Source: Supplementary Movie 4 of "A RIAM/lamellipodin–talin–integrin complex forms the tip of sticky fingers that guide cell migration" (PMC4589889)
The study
The authors use bimolecular fluorescence complementation (BiFC) in living cells to ask where the adaptor protein RIAM (or its relative lamellipodin), talin and integrins come together, and what this has to do with protrusion at the edge of migrating cells.

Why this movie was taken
It repeats, in PtK1 rat kangaroo kidney epithelial cells, which form large lamellipodia, an experiment first done in U2-OS cells. Cells express RIAM joined to one half of Venus (VN-RIAM), integrin αIIbβ3 with the other half on the αIIb tail, and mCherry-LifeAct, which marks filamentous actin. Venus should fluoresce only where the two halves are brought close together; the design assumes endogenous talin bridges them. Cells were plated on fibrinogen for 2 h, then imaged live by spinning disk confocal microscopy (SDCM). Three panels show the same field: LifeAct (grey, left), BiFC (grey, middle), overlay (right; LifeAct red, BiFC green). Scale bar 10 µm. The interval is not given for this movie; the methods say typically 5 s.

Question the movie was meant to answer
Where in the cell is the BiFC signal, and how do its position and intensity relate to actin and the cell edge over time?

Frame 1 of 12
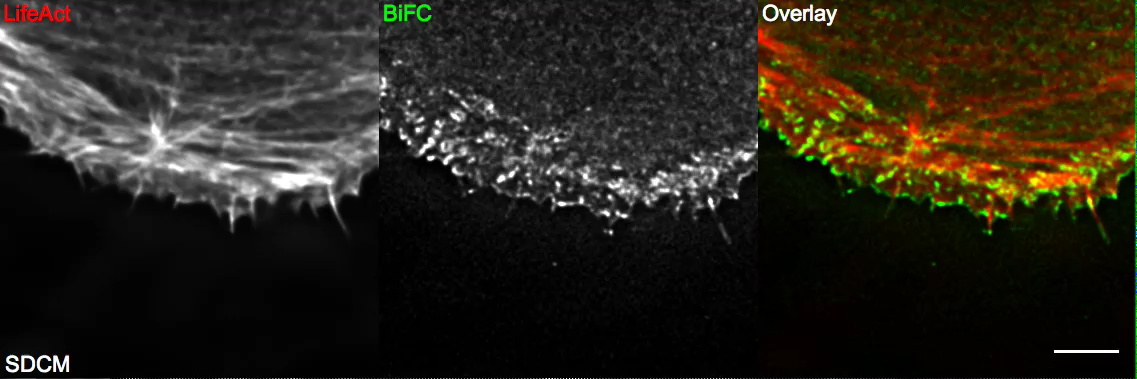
The complex being filmed links actin-based protrusion to integrin adhesion at the epithelial cell's edge. From other work, RIAM, an effector of the small GTPase Rap1, binds talin and Ena/VASP proteins; talin binds the integrin β tail, activates the receptor and connects it to actin. Lamellipodia advance by polymerizing actin at the membrane, while integrins grip the matrix, here fibrinogen, the ligand of αIIbβ3. Venus reports RIAM close to integrin, but talin's bridging role is inferred. Because joined Venus halves are usually very stable, the signal shows where complexes are and have been carried, not necessarily where they are forming.

The cell now has a scalloped, spiky margin and no broad, smooth lamellipodium. LifeAct marks thick bundles running roughly along the edge, some converging on a star-shaped node, so the cortex is probably contractile and this margin paused or weakly protrusive; a single frame cannot settle that. RIAM–integrin complexes are concentrated in the outer several micrometres, as short patches resembling adhesions, with some lining the membrane and sitting at the tips or along the shafts of spikes, which could be filopodia or retraction fibres. The interior has only faint, diffuse signal despite abundant actin bundles, so the complex does not simply follow F-actin.

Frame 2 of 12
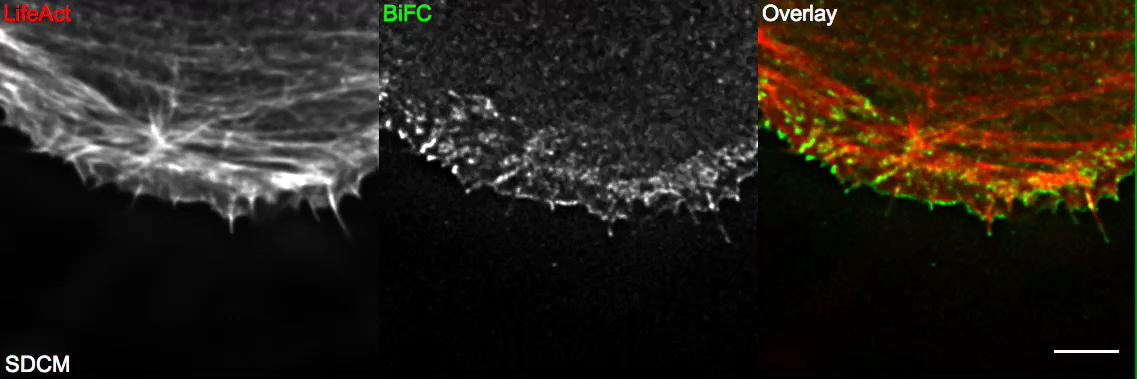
RIAM–integrin complexes now line the membrane more continuously, while the actin beneath them has hardly reorganised. Stretches of edge between spikes that carried separate spots now show thin, nearly unbroken Venus lines. LifeAct shows the star-shaped node, the edge-parallel bundles and the main spikes in nearly the same places, and most of the margin has not measurably advanced, so the change in the complex does not follow from the edge moving. The exception is the recess beside the central large spike, where a faint actin-containing sheet spreads roughly 0.5–1 µm farther out, while the brightest Venus there still lines the older edge behind it.

If the interval is seconds, new Venus is an unlikely source, since complementation and chromophore maturation are slow (PMC6597557). More probably, existing complexes spread or were carried along the membrane, perhaps toward sites where RIAM could recruit actin-polymerizing partners. Patches behind the edge look dimmer, but Venus drops by about a sixth even deep in the cell while LifeAct does not, which fits photobleaching better than complexes dispersing. The spikes have neither clearly grown nor shortened, and one keeps its Venus spot at the tip, so filopodia and retraction fibres remain indistinguishable.

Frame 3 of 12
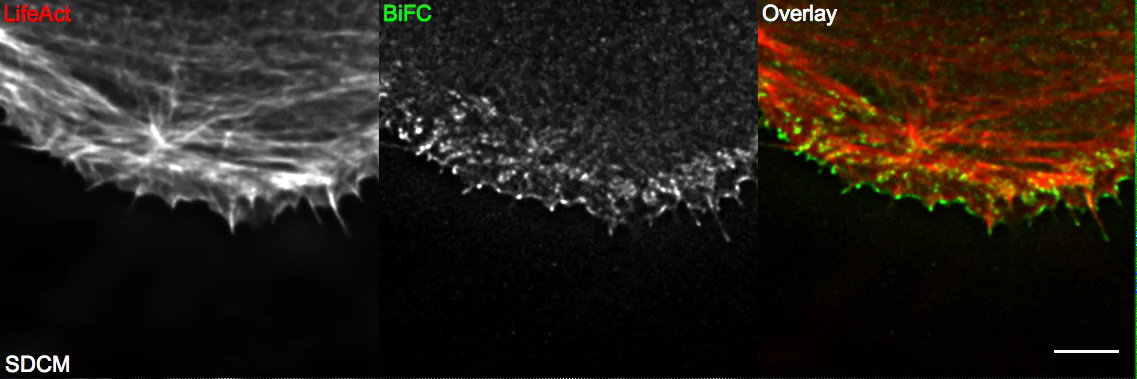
The cell is pushing out a local sheet: the recess beside the central large spike fills with LifeAct-marked cytoplasm, and its edge now lies up to about 2 µm farther out than at the start. Because a faint haze of actin was already there, this could be a new lamellipodium-like sheet or a ruffle settling into the focal plane. The Venus arc that marked the old edge is still roughly in place but broken up, and a fainter Venus line has appeared along the new edge, so most complexes stay behind while the membrane moves ahead.

Elsewhere the margin makes no net advance. Along its middle, the nearly continuous Venus lines have broken into spots, several at cusps with short LifeAct spikes between shallow concave arcs. Such scallops are expected where tension draws membrane inward between adhesive anchors, so RIAM–integrin complexes may mark those anchors, though grip itself is not measured. The earlier lining was therefore not a lasting shift to the membrane. The star-shaped node and thick bundles hold still, so existing complexes are probably being redistributed by local membrane movement. The longest spike keeps its length, while a shorter neighbour has a brighter Venus tip.

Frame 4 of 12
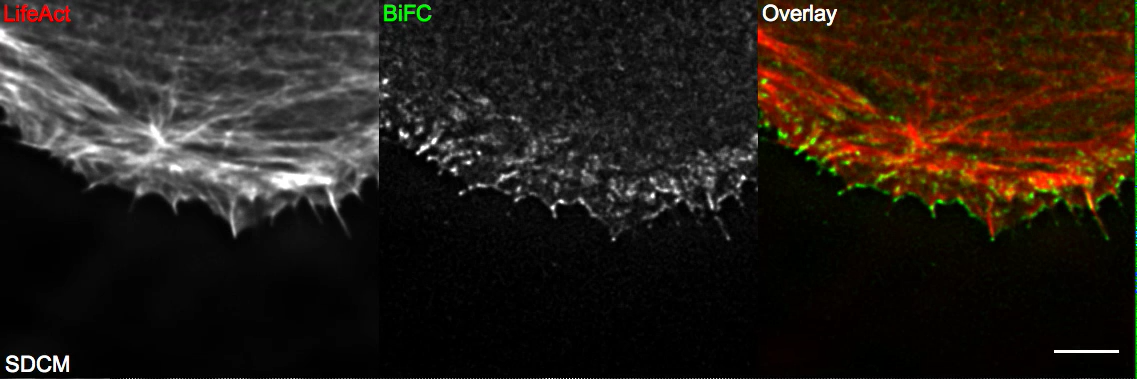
The central large spike and the sheet beside it are now growing outward together, with RIAM–integrin complexes at the spike's tip. The spike, bright with LifeAct, ends slightly less than 1 µm farther out, still carrying a Venus spot, and the actin-filled web on one side of it has moved out by a similar amount. A mid-margin cusp has become a short Venus-lined stalk, while the arcs beside that cusp have hardly moved. A retracting edge would leave its anchor in place, so this favours local actin polymerization, filopodium-like at the spike and lamellipodium-like in the web, though one step could still partly reflect focus. The complexes at the tips are well placed to recruit Ena/VASP, but that role is not shown here; the advancing web itself carries only a weak Venus rim.

Thin Venus lines again join many of the spots, so the lining I called transient seems instead to fluctuate. One inner cluster now looks like a short strand meeting the membrane, while the general dimming behind the edge matches the continuing loss of Venus throughout the cell. The star-shaped node and main bundles hold still. The long spike farther along keeps its length, so growth is not uniform.

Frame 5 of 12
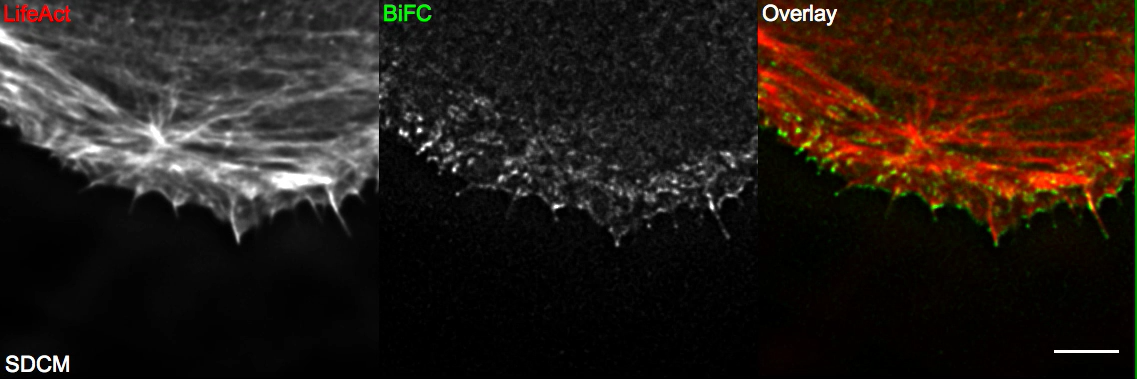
The central large spike and the web beside it are still growing, which strengthens the case that actin polymerization is pushing out a filopodium together with a small lamellipodium-like sheet, rather than a retraction fibre being left behind. The LifeAct tip lies nearly another 1 µm out, slightly displaced sideways, and the edge of the web has followed by about 0.5–1 µm, so the spike barely lengthens relative to the membrane on that side. RIAM–integrin complexes remain at the tip; they may travel with the growing end or be resupplied along the membrane, and the frames cannot distinguish these. On the spike's other side, the middle margin has also begun to edge outward by about 0.5 µm.

The long spike farther along keeps its length, but its Venus, previously interrupted near the base, now forms an almost continuous line along the shaft. The complex can therefore redistribute along a spike without visible extension, so its presence alone does not predict growth. Elsewhere the membrane lining has broken up again along much of the middle margin, while an arc beside the long spike has become more continuous. The star-shaped node and main bundles hold still, so local membrane movement or clustering remains more likely than a cell-wide change, although focus may contribute.

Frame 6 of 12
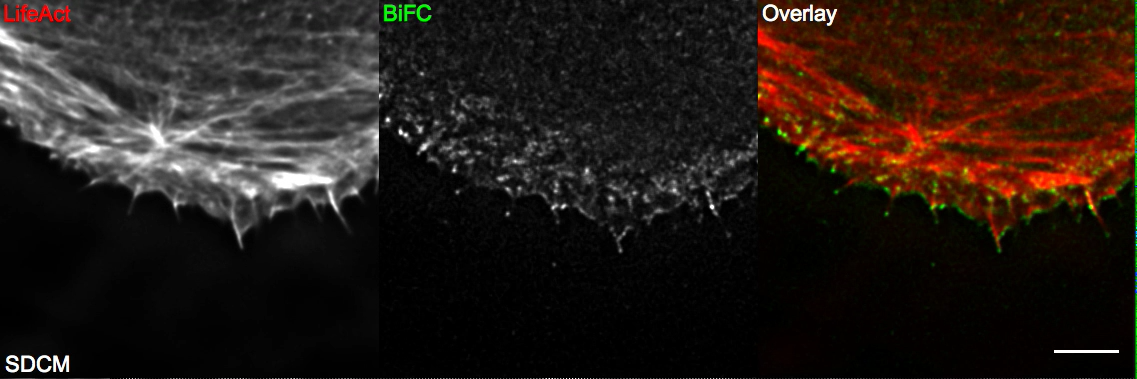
The central filopodium continues to extend, its LifeAct-marked tip ending roughly 0.8 µm farther out, while the web beside it has almost stopped, so the spike now grows beyond the sheet instead of with it. RIAM–integrin complexes form a Y there, two lines following the edges of the web where it tapers to a point and running onto the shaft. They probably follow the plasma membrane around the actin-rich core, as expected for an integrin-bound complex. The earlier single bright tip spot is now less dominant, so the complexes may be spreading along the growing membrane or lagging behind the tip.

A neighbouring spike gains a distinct Venus spot at its end without clearly lengthening, again separating tip accumulation from growth. Transport along the existing shaft or clustering there is likelier than new fluorophore, though the tip may have moved into focus. Along the middle margin, a stretch keeps creeping outward by another half micrometre. Elsewhere the membrane lining is fragmenting: one tip spot has lost its line back to the edge, and the bright Venus bar at a cusp has become two spots. Turnover of the lining therefore appears local, while the star-shaped node and thick bundles stay put.

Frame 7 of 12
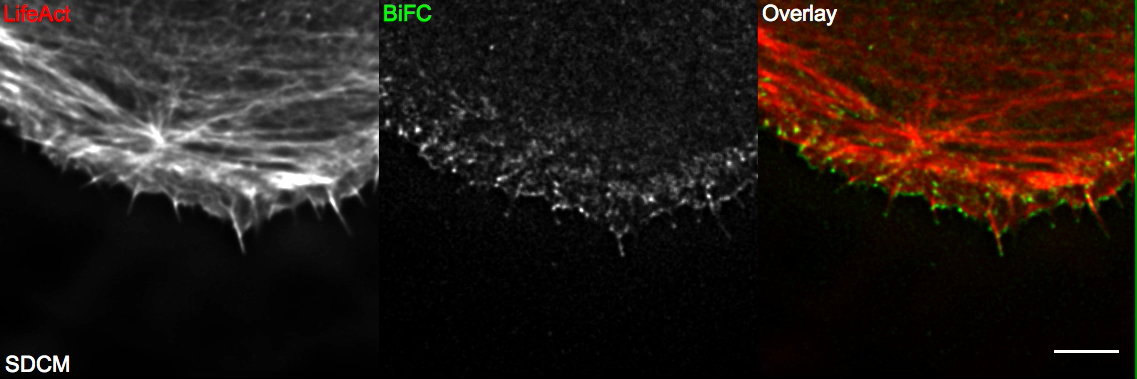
The central filopodium keeps elongating by local actin assembly, but more slowly: its LifeAct tip lies about 0.6 µm farther out, while the web beside it and the star-shaped node barely move. RIAM–integrin complexes still follow its membrane, but the Y is now more compact, with a spot on each arm and a junction slightly farther back, so the broad base may be narrowing into shaft as the tip extends. A small Venus spot remains near the end, which weakens the idea that complexes simply lag behind.

The long spike farther along has lost its brightest Venus spot and keeps dimmer ones nearer the base plus a thin distal line, although its LifeAct core is the same length. Its complexes probably shifted along the membrane or partly left the focal plane. On the far flank, one slanting spike has lost its Venus tip, and a faint new LifeAct spike has appeared at its base pointing the other way. Elsewhere, Venus again outlines a concave arc between cusps and rejoins two cusp spots, while the adjoining line has condensed into spots, so the lining keeps fluctuating where the edge is still.

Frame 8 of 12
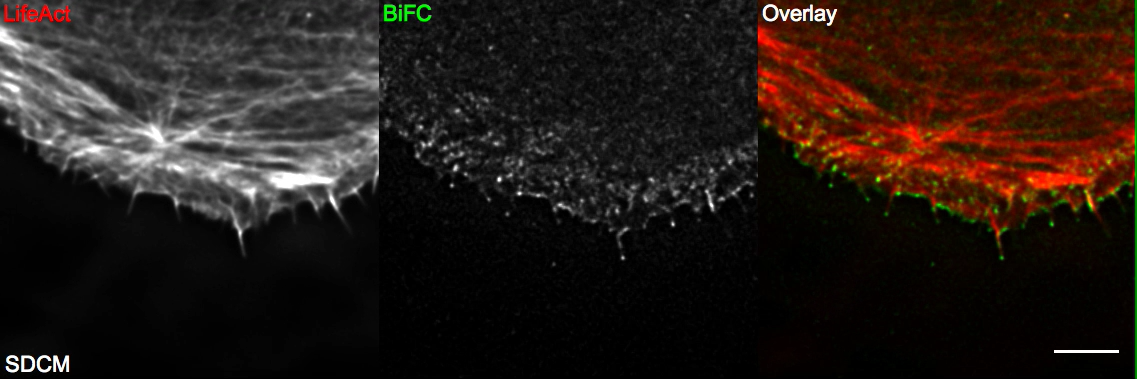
RIAM–integrin complexes now cap several thin protrusions along the flank of the margin, where the cell is producing filopodium-like spikes. One complex-rich spot at the membrane now has a counterpart roughly 2 µm beyond it, joined to the cell by a faint LifeAct shaft; this could be rapid extension, or an existing spike coming into focus. Next to it, the slanting spike has shortened and faded, while the new one pointing the other way has grown clearer and gained a distinct Venus tip. The two are visible together, so one spike is replacing another, with complexes reaching the tip of the newcomer.

The central filopodium adds only about half a micrometre, so its growth is slowing. Venus now runs along much of its shaft to a clear tip spot, while its base crosses a membrane line to form a T. Complexes therefore keep reaching the tip. Between this filopodium and the next cusp the margin has pushed out by a further half micrometre or so as a ragged, actin-filled sheet, with Venus along parts of its rim. Two neighbouring spikes keep their length and tip spots, and the thick bundles and node hold still, so remodelling remains local.

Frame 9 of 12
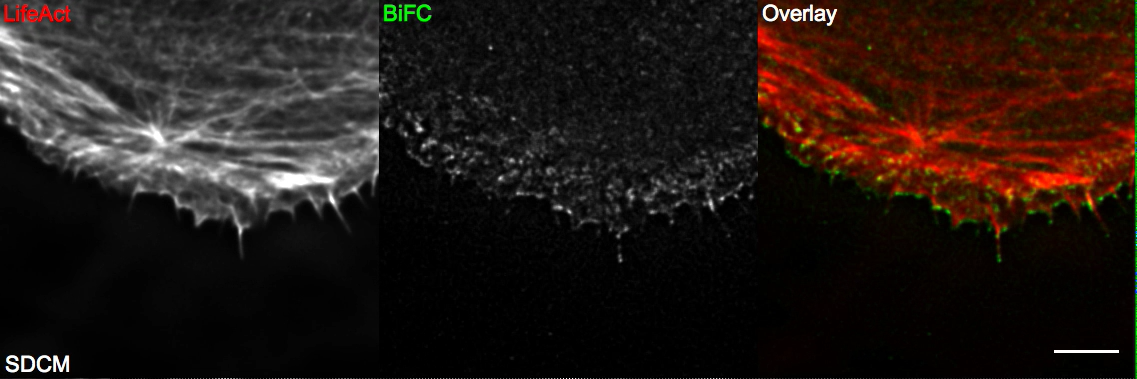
The margin between the central filopodium and the neighbouring spike makes its largest local advance. The ragged sheet that had been creeping outward has become a sharp, LifeAct-rimmed point, reaching roughly 1–2 µm farther out between shallow concave arcs. Actin polymerization probably pushed this corner out while membrane tension shaped the flanking arcs. RIAM–integrin complexes line the concave arc beside it and the older edge on its other side, but mark the point itself only weakly. The membrane that advanced fastest is thus not the richest in complex; existing complexes may need time to spread onto it, or may favour membrane that is standing still.

Caps along the flank have largely disappeared. One LifeAct spike there is shorter and fainter, consistent with retraction or loss of focus, whereas the spike at the far side of the arc keeps its length but loses its Venus tip. Tip accumulation is therefore reversible and not needed to maintain a spike over this interval. The central filopodium gains little length, and its shaft Venus now appears beaded, with a tip spot remaining. The star-shaped node and thick bundles stay still, so this remodelling remains confined to the edge.

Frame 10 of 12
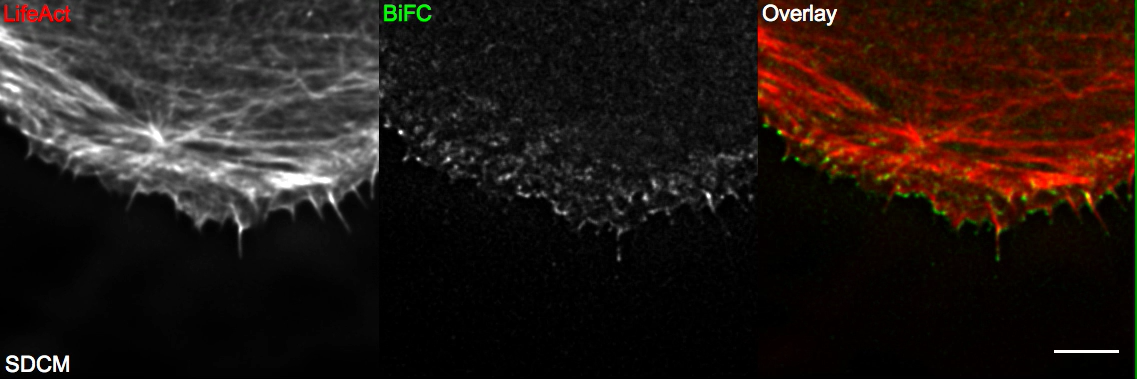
The pointed corner makes one more small advance, about half a micrometre, while the rest of the edge holds its gains. The central filopodium shows no measurable extension of its LifeAct core, consistent with tip assembly now being balanced by rearward flow, although neither is measured here. RIAM–integrin complexes still lie in beads along its shaft with a spot at the tip, so their presence does not ensure continued growth. Venus now follows the corner's flank and the adjoining membrane, which suggests existing complexes are spreading onto the new outline; that the corner stays out argues against a momentary ruffle.

Along the long spike, the strongest Venus now sits about 1 µm closer to the base and overlaps the actin core more closely, while the spike keeps its length. Existing complexes may have been carried inward by actin flow or clustered near the base; a focus shift could also contribute. A compact Venus spot has brightened just behind a neighbouring arc, perhaps local clustering, whereas the star-shaped node and thick bundles barely move.

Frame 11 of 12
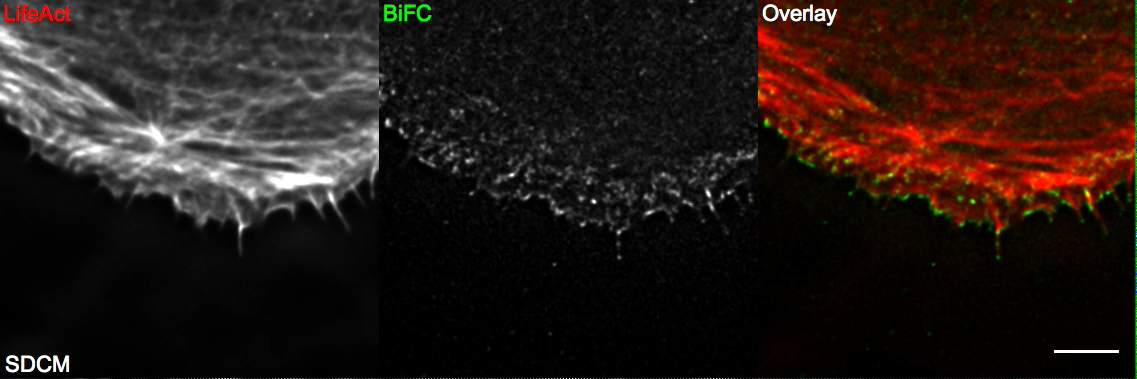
The edge has stopped gaining ground, while RIAM–integrin complexes regroup behind it. Two compact, round Venus spots now stand out roughly 3–4 µm behind the pointed corner, where LifeAct is comparatively weak. Given the slow maturation of joined Venus, existing complexes probably clustered there or moved into focus; they could be small adhesions or integrin-carrying vesicles.

The corner itself is blunter and withdrawn by up to half a micrometre, with Venus now concentrated at its apex, so complexes gather there once the push has ended. The central filopodium has begun to withdraw, its LifeAct tip lying about 0.3 µm farther back; its Venus remains beaded, with a strong spot at the base and a weaker one at the tip. Complexes thus persist on a spike that has stopped growing. Farther along the flank, a LifeAct spike is fainter and slightly shorter, while Venus newly outlines a nearby shallow arc. The star-shaped node and thick bundles still barely move.

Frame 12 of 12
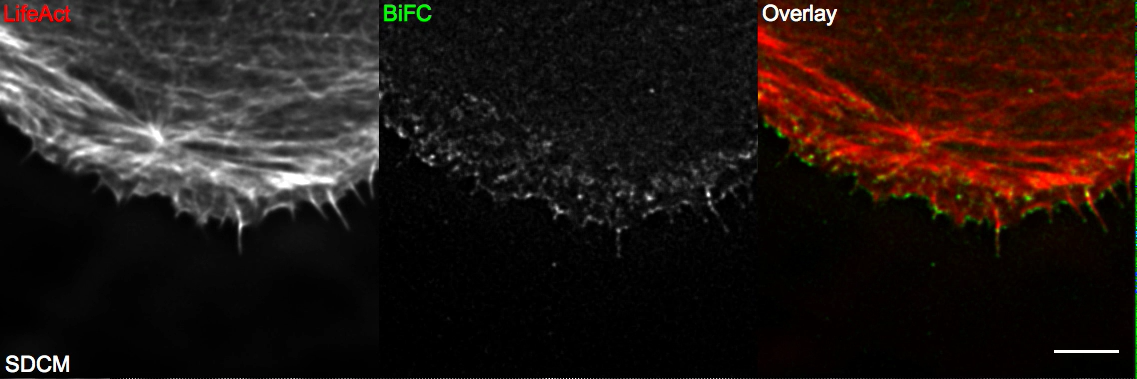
The edge ends the movie still exchanging small protrusions without a cell-wide advance, while RIAM–integrin complexes shift locally along it. The LifeAct-filled corner stays out, but Venus has largely left its apex and now marks mainly its flanks, so a strong accumulation at the tip is not needed to hold it over this interval. On the next cusp, a Venus-rich spur has appeared, up to 1 µm long. Farther along the flank, a thin spike has faded and the broader LifeAct point beside it stands out.

Of the two round spots behind the corner, the dimmer stays put and the brighter is gone. The first could be an adhesion; the second was more likely a vesicle or left focus. The central filopodium withdraws by another 0.3 µm or so; Venus thinly lines its shaft again, but its tip spot has faded.

Across the movie, complexes favour the edge and spikes while the actin-rich node and bundles hold still, but their brightness does not predict growth. Spikes are not the only protrusions: sheet-like stretches on both sides of the central filopodium gained about 2–2.7 µm and largely kept it. Complexes line these new edges, often weakly while they advance, so their role in pushing sheets is not supported here, though not excluded.

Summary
RIAM–integrin complexes, reported by Venus, link adhesion receptors to a potential recruiter of actin-polymerizing factors; endogenous talin is the presumed bridge. No interval is given; at the typical 5 s, 12 frames would span about a minute. In frame 1, complexes form bright patches in the outer several micrometres, line parts of the membrane and occupy spikes; the lining then breaks and re-forms locally. Protrusion is local but real. A recess beside the central spike fills with an actin-containing sheet by frame 3, and that sheet and the spike move out together to frame 5. The sheet then stops, while the spike, probably a filopodium, goes on to gain about 4 µm in all by frame 9, carrying complexes on its shaft and usually its tip; it stalls and withdraws by about 0.7 µm by frame 12. On its other side the margin creeps outward from frame 5 and forms a pointed corner by frames 9–10, a mean gain of about 2.7 µm that is largely kept. The star-shaped actin node and thick bundles hold still. Venus fades by about 60% throughout the cell, deep interior included, while LifeAct does not, so the overall dimming is mainly photobleaching. Existing complexes were probably redistributed, because complementation in this protein family is slow and irreversible (PMC6597557).

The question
The movie answers this partly. Location is clear: Venus in the outer 5 µm is about twice that deeper in the cell at the start, at the membrane, in cusps and spikes, and equally in patches behind the edge, while the interior, rich in actin bundles, has only faint signal. Complexes therefore follow the cell periphery rather than F-actin in general. They accompany filopodial growth (frames 4–9) and line the new sheets, but they also sit on a long spike that does not grow and persist after growth stops (frames 10–12). Stretch by stretch, Venus at the edge shows no correlation with advance before or after each step. The rim of the recess sheet is weak while it advances (frames 3–4) and brighter after it stops, and the corner is weak at its point when it pushes out (frame 9). Intensity thus does not predict protrusion. The broad lamellipodia for which PtK1 cells were chosen are absent, though small sheets do form; neither talin dependence nor causation is tested.

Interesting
First, complexes shift along spikes without those spikes growing, and tip spots come and go. Transport along the membrane or actin could be separate from elongation. I am moderately sure of the redistribution, but not its mechanism; faster z-stacks, kymographs and photoconvertible tags, with myosin-X perturbed, would test it.

Second, Venus seems to lag behind advancing sheets and build up on membrane that stands still: relative to the fading cell, still arcs become brighter late in the movie. Complexes may reach new membrane slowly, because joined Venus cannot re-form quickly, or may gather where adhesion holds the edge. Confidence is moderate, because thin sheets also give less signal. A membrane marker for normalising, a reversible reporter of the same interaction and paxillin as an adhesion marker would discriminate.

Third, Venus often marks cusps between concave arcs. These could be adhesive anchors resisting membrane tension, or sites where filopodia start, as one cusp became a stalk by frame 4. The pattern is fairly clear, its function uncertain. Traction microscopy, reflection interference imaging and integrin or RIAM mutants unable to engage talin would discriminate, with the last also checking whether the BiFC signal requires talin.

